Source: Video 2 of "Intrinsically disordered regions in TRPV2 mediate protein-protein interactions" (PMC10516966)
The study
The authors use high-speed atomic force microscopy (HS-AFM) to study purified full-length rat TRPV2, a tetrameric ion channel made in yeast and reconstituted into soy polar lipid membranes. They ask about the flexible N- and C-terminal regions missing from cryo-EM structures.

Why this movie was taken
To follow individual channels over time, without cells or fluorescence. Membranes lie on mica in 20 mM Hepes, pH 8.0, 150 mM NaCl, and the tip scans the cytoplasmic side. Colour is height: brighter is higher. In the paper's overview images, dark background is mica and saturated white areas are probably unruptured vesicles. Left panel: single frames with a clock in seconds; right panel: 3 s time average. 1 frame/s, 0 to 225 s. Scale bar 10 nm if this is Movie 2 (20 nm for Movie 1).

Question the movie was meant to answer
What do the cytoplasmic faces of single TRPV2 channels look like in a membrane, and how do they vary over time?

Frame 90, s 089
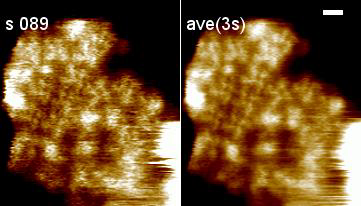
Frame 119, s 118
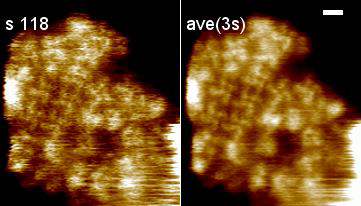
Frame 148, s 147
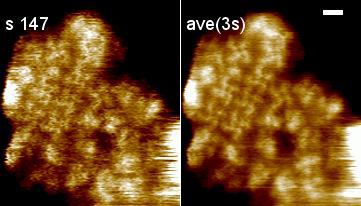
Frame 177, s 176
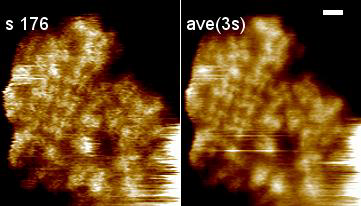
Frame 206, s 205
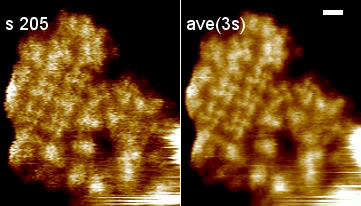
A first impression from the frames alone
Tall tops change height one at a time, in different directions, and hold the new level for tens of seconds. Seen: the upper-right top falls at about 85-100 s, the upper-left at about 130 s and the right-tip at about 150 s, while two tops below the low area rise from about 170 s. None moves from its place. Known: disordered protein segments rearrange far faster than one 1 s scan, so simple tail flicker should average out. Inference: a slower process sets height, such as tails collecting above the skirt, tails sticking to lipid or a neighbour, tilting, or an adduct coming and going. Opposite directions argue against a single tip change, but local tip contact remains possible.

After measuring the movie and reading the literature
Bumps near a membrane's edges change height slowly
In one atomic force movie of a TRPV2-packed membrane, five tall bumps rise or sink at different times, but many other spots near holes and edges do the same, most changes are gradual, and the movie cannot tell channel behaviour from loose material or scanning effects.

The molecular cause cannot be tested with these files: there are no tail-deleted channels, force series, feedback-error images or heights in nm. What can be tested is whether the tall tops really change, whether they step, and whether they differ from the rest of the patch.

They do change. Of seven tall tops measured, the five the first reader named exceed 121 brightness units against both an interior-lattice and a local reference, three down and two up; two others do not. Row-matched references do not remove this.

They are less special than first claimed. My first control used 42 interior sites. Scanning the whole patch, 312 of 1116 sites pass the same threshold, 272 of them downward, so slow patch-wide trends contribute. With a local background, 72 of 482 sites still pass, in about 21 clusters, and the named tops rank only at the 88th-97th percentile.

Nor do they mostly step and hold. Only the right tip and B1 are abrupt. The upper-left is a 30 s decline, B2 fits a long ramp better, and the upper-right is fitted better by a straight line than by one step. Later levels keep drifting. The upper-left peak also moves about 2.6 nm.

One pattern is useful: away from the vesicle and with local background, 38 of 193 sites within about 10 nm of a hole or edge change strongly, against 3 of 188 deeper in. With the interior reference this is weak, the grid sites are not independent, and edges are where this microscope is least reliable. Sites that began tallest tend to fall (12 of 21 change strongly), which fits removal but also regression to the mean.

The lattice repeats at 13 nm with wings 4.4 nm apart, while tops are about 7-8 nm wide, so they match neither a wing nor a whole channel. Similar long-lived bright spots appear in Movies 5 and 1, two of five opened. Loose material or poorly supported protein, altered partly by scanning, is my favoured account. A streak crosses the lower pair at 175 s and two other events have raised streaks; three have none. Tilting at defects and slow baseline or tip effects remain open. Tail collection is weakly supported because deep-interior channels have the same tails.

The paper's figures never show height over time; they plot lateral tail bridges, with a 2.2 s lifetime. Height blinking of single channels is known for MloK1. What remains is a modest description, not a new channel state.

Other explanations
1) Whole channel or subunit tilting or riding up where neighbours are missing (about 25%, inferred). For: edge and hole enrichment with a local reference, 38/193 against 3/188; unchanged UL footprint. Against: tops are smaller than a 13 nm tetramer and no four-wing unit was seen to rise; B1-B2 joint timing depends on the reference.
2) Tip, feedback, slow baseline or display effect (about 20%). For: 272 of 312 large changes are downward with one lattice reference, showing patch-wide trends; streak at B2 and raised streaks at two other events; edge location; clipped colours. Against: changes of both signs survive a local reference (22 up, 50 down) and row matching.
3) Disordered tails collecting above the skirt, or a slow channel state (about 10%). For: tail bridges lasting beyond observation exist in the paper. Against: deep-interior channels carry the same tails but only 3 of 188 sites change; measured bridge lifetime is 2.2 s with long bridges excluded; tests with tail deletion, force series or ligand cannot be run on these files.

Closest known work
Nearest: PMC5034309 (opened, passages), MloK1 channels and subunits blinking between two heights in HS-AFM. Same: single molecules change height independently. Different: 1-2 frame dwell, ligand dependence and a control there; slow, mostly gradual, defect-linked changes without control here. What is left as new is only the description in TRPV2 membranes. PMC10516966 (source, opened): tail bridges, lateral, 2.2 s. PMC7496922 (opened, passages): scanning strips bound protein; a general route to losses. PMC9776203 (opened, passages): disordered proteins by HS-AFM, no channel height steps. PMC6162275 (abstract only): SthK domain changes with ligand.

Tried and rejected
My own first control (42 interior sites) was rejected as too selective after the patch-wide scans. A stepwise two-level model is rejected for UL and UR, not favoured for B2, and acceptable for the right tip and B1. Single global tip change: unlikely, since both signs survive a local reference. Whole-row flattening: does not remove the changes. Repeated frames: none. Exchange between tops: rate correlations -0.27 to 0.30, no support. Streaks as sole cause: not supported for UL, right tip at 151 s and B1. Heights in nm and dwell constants: not obtainable, no colour scale for this movie and too few events.

